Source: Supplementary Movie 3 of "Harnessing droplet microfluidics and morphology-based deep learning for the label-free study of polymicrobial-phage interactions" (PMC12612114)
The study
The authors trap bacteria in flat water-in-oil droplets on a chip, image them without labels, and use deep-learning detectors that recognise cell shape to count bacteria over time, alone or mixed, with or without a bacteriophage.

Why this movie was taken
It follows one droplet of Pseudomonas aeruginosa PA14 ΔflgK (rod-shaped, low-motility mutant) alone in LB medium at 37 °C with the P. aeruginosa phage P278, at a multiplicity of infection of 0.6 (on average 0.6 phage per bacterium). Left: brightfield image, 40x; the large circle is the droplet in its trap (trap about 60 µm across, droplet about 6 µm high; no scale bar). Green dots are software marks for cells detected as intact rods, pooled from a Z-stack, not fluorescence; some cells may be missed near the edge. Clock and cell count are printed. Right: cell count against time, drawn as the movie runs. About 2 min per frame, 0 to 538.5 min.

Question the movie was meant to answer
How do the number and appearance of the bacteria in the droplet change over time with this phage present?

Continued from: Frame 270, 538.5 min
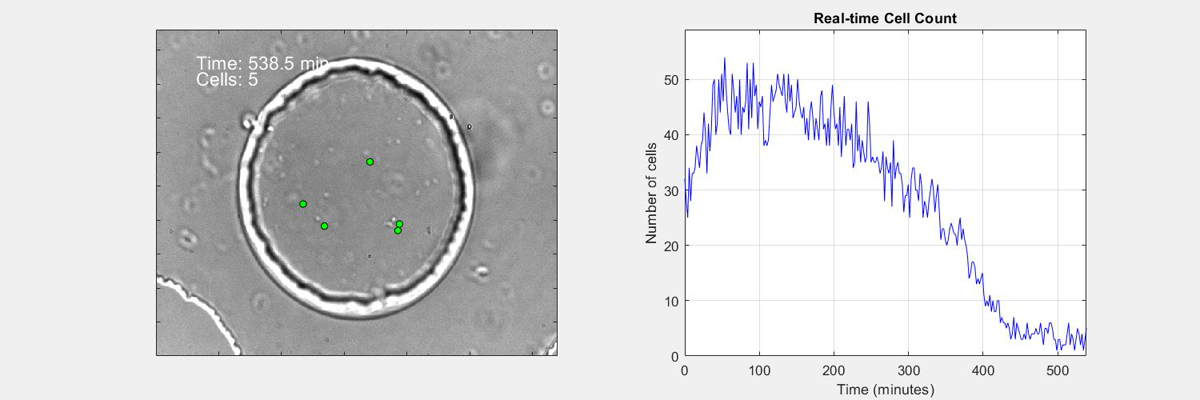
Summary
Infection and bacterial division competed inside a sealed droplet of roughly 17 picolitres, where released phage stays with its hosts. Lytic phages generally adsorb, replicate inside intact-looking rods and burst them, freeing virions for the next round. Here the PA14 population first grew, doubling in roughly 65 minutes, from 32 counted rods to a peak of 54 near 53 minutes. It then stalled at about 40–53 until roughly 150 minutes, with births balancing losses or few cells doing either. The count slipped to about 40 by 236 minutes and 24 by 357 minutes, partly because stuck-together rods were undercounted. Loss then sped up: intact rods fell from 20–25 until 377 minutes to 9 at 403 and 3 by 437. From then until 538.5 minutes the count stayed at about 1–7, among pale specks that fit lysis debris. Scattered, self-amplifying infection probably explains this sequence. Fluctuations over a few minutes mostly reflect missed cells, and no individual burst was resolved.

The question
With phage present, the bacteria rise about 1.5-fold, stall, decline slowly and then collapse. The frames at 0, 37.7, 235.8, 357.3 and 538.5 minutes show this clearly, and the emptying droplet confirms the collapse. Appearance is answered only partly. Most rods stay short and intact into the decline. Small knots of rods form from about 236 minutes, and one can be followed from about 343 to 378 minutes, so some cells probably stick together. Late remnants are pale, small and speck-like. Rounding before lysis was never traced in a single cell. Cause is inferred, since there is no matched phage-free droplet and viability cannot be read from shape. The study's other droplets support phage killing: without phage, P. aeruginosa mixed with Staphylococcus aureus kept multiplying past 50 cells over 193 minutes; with this phage at 2.5 per bacterium, P. aeruginosa fell while S. aureus multiplied and persisted for 16 hours.

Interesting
First, collapse came hours later than expected for phage and hosts this close together; a well-studied lytic phage bursts P. aeruginosa strains after 11–46 minutes (PMC11409504). If random adsorption stopped 45% of cells and the rest divided once, numbers would rise about 1.55-fold, near the rise seen. In the higher-dose mixed droplet P. aeruginosa hardly increased and fell only after about 320 minutes, which fits early arrest and late lysis, though competition with S. aureus could also limit growth. Slow replication or lysis inhibition, which can delay T-even phages for hours (PMC6832632), might be the cause. This is speculative; a phage genome reporter with single-cell tracking, across several doses, would test it.

Second, loss per cell accelerated, from halving in about two hours to about 30 minutes. I am confident of the acceleration, less so that virion amplification drove it. Droplet titres over time, phage-free controls and prophage-deleted hosts would separate amplification from toxicity or prophage induction.

Third, rods clumped before the collapse, and a small free-floating aggregate recurred from about 523 minutes, while about 100 minutes passed at the floor without regrowth. DNA from lysed cells could hold the clumps together, and the last one could be dormant survivors or debris; I cannot tell which. Viability dye, DNase treatment and recovery of droplet contents in fresh medium would help.

